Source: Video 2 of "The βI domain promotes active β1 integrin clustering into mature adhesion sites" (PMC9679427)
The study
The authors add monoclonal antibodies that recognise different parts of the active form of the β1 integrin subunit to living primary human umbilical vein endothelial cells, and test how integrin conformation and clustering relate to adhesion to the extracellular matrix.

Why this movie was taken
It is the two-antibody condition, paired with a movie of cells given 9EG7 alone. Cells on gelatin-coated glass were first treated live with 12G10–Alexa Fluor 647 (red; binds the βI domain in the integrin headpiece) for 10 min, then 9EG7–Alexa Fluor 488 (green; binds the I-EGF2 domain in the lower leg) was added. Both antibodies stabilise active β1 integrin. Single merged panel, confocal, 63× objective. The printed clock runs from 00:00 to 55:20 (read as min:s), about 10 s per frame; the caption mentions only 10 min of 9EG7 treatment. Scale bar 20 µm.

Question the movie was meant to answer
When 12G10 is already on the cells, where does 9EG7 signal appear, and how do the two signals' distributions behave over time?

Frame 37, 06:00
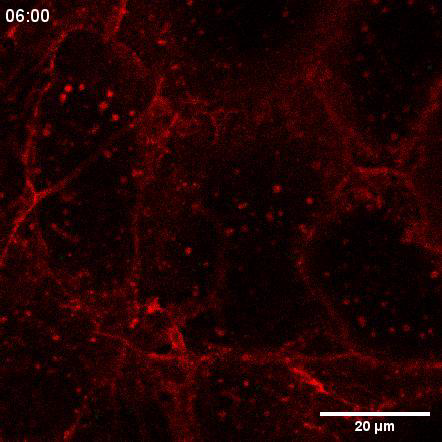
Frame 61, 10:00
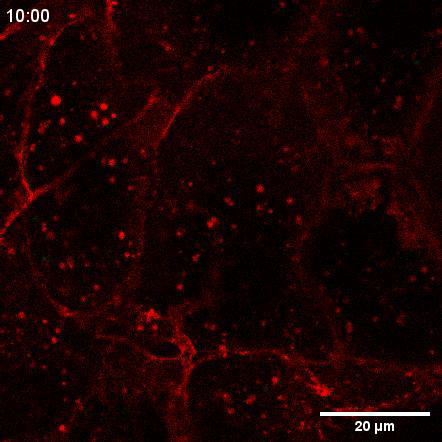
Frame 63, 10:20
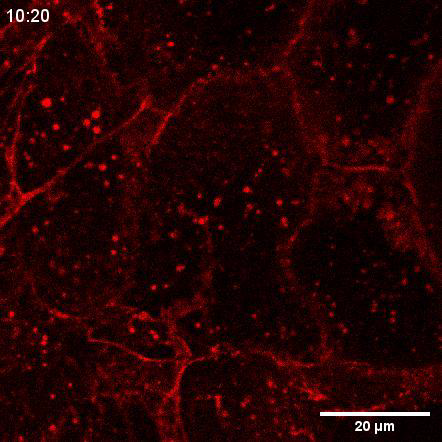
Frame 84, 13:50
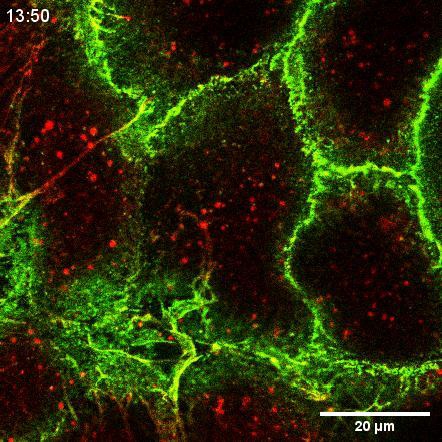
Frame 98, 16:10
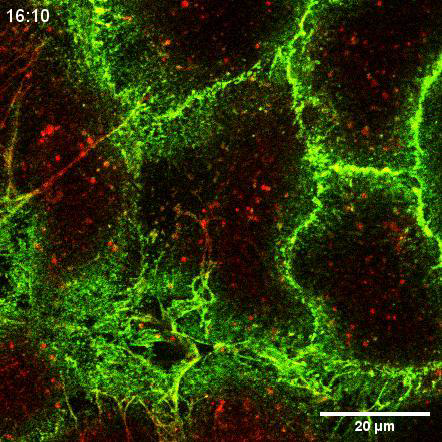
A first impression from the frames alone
A structure that 12G10 labels within about 1.5 min needs more than 20 min to fill with 9EG7, from its ends inward. Seen: 12G10 marks the whole length of the process by 01:30. After 9EG7 addition (about 10:10), neighbouring borders are bright by 12:30, but the middle of the process stays 12G10-only past 23:20 and keeps a short 12G10-dominated stretch at 34:50. The left fork and fan fibres also stay 12G10-weighted for minutes. This complicates the slow-access reading in the notes, because a similar-sized IgG labelled the same place quickly. Inference: neighbouring membrane may have covered the process after 12G10 bound; β1 there may show an active headpiece while the lower-leg epitope stays closed; or 9EG7 may be depleted at the dense end sites, giving a binding-limited front. Filling from both ends favours entry or capture from the ends, but does not exclude a spreading conformational change. It also limits the claim that the strongest 12G10 borders take most 9EG7, since these strongly 12G10-labelled lines take little at first.

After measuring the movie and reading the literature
Second antibody slow to fill under covered cells
In one filmed field of cells already treated with one integrin antibody, a second antibody lit the cell borders within about two minutes but took about 20 minutes to half-fill the middle of a single process crossing a cell, and the nearby cell surface was slow in much the same way; the cause was not tested.

No available movie can test the cause: there is no z-stack, neutral β1 antibody, Fab given after 12G10, or reading of free 9EG7. The one shape test, square root of time, did not discriminate. Everything about mechanism below is inference, from one process in one field.

The process and its delay are real. 12G10 outlines it within 40 seconds. After 9EG7 is added, its ends turn green in 1-2 minutes, while the middle takes 6.5-17 minutes to pass a low threshold and 12-22 minutes to reach half of its own late level. The middle is already weakly green at 23:20, and by 34:50 it is no longer red-dominated. Filling is lopsided: from the right a front moves from 24 to 14 µm in ten minutes, while on the left the edge stalls near the fork and the middle later rises more or less together.

The main correction concerns the surroundings. Membrane on either side fills in the same order, and the median arrival across the field lengthens from 1.3 minutes at borders to about 22 minutes 7-12 µm away. At fixed thresholds the flanks never lead, though that favours the brighter process. Scaled to their own plateaus, the process is later at 7 of 16 positions, earlier at 8 and equal at 1, and near its middle it lags by 7-10 minutes at two. So the delay is largely shared, but an extra delay in the process is not excluded.

With 9EG7 alone, interior structures gain signal with half-times near 3 minutes in 2 of 2 periods, without a visible inward front. V2's median over its first ten minutes is no slower (2.5); its quartiles are wider, its 5-95% range resembles V5's, and the mask omits the dimmest pixels. In V5, after 12G10, green rises at one edge region from 48 to 163 and in one centre region from 28 to 39. That is edge-first gain; no moving front was shown there.

The reading I prefer, at about even odds, is that border sites capture 9EG7 first and little passes beneath the cells. A tighter cleft, unequal dose (12G10 arrives with a free glow that 9EG7 lacks) or a slowly opening leg remain possible.

Fig 1D of the paper prints this movie to 10 minutes, with the dark interior visible, and the text discusses only lost fibrillar adhesions. The nearest principle, the binding-site barrier, is known in tumours. What is new is a timing measurement on one example. It bears on how missing interior 9EG7 at 10 minutes in this movie is read, not on the paper's fixed-cell results.

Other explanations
(a) 12G10 tightens the basal cleft, or neighbours cover the area, slowing any IgG: about 18%. For: edge-first 9EG7 seen only after 12G10. Against: no direct evidence; cleft and height never measured. Could act with the best explanation. (b) β1 in the process has an active headpiece and a closed lower leg that opens slowly: about 12%. For: 12G10 present long before 9EG7, and on own-plateau timing the middle lags its flanks by 7-10 min at 2 of 16 positions. Against: nearby membrane is also slow and delay grows with distance from borders. Not excluded. (c) Unequal local dose: about 15% as main cause. For: 12G10 arrives with bright free glow (mean red 76 at V2 frame 1; 6 to 159 in one frame in V5), 9EG7 shows none, although Methods give 10 µg/ml. It weakens the first reader's argument that fast 12G10 excludes slow access. Against: 9EG7 alone also lacks glow yet reaches interior structures in V1 and V5. (d) Focus, bleed-through or display: about 5%. Against: fork, line and flanks share one plane and frame, and the order is stable over frames; no z-stack to settle it.

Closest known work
Nearest opened: PMC9679427 (source), same movie in Fig 1D, read as loss of clustering; what is left as new is the measured filling time of one process and its surroundings over 45 min. PMC8895951 (opened, passages): reviews the binding-site barrier, antibody held by the first antigen met; same principle, but tumour tissue over hours to days and not integrin. PMC5076510 (opened; no match for 9EG7 or 12G10): allosteric masking of integrin epitopes, no live imaging seen. PMC5643388 (search abstract only, not opened): incomplete antibody penetration in tumours. Nine searches returned no description of such filling beneath endothelial cells; they cover titles and abstracts of open papers only.

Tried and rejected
Dynamic-programming trace jumped to red vesicles, replaced by a cubic-offset fit. Square-root-of-time law: depends on origin, not evidence. 'From both ends': only the right side advances clearly. 'Process-specific block' is not supported at fixed thresholds, but own-plateau timing is mixed (7 later, 8 earlier, 1 equal of 16), so it is weakened and not ruled out. V5 distance bins past 5 µm failed for lack of pixels. Brightness was not compared between movies because scaling is unknown. Not run: border-distance timing in V1, any measurement in V3 or V4.

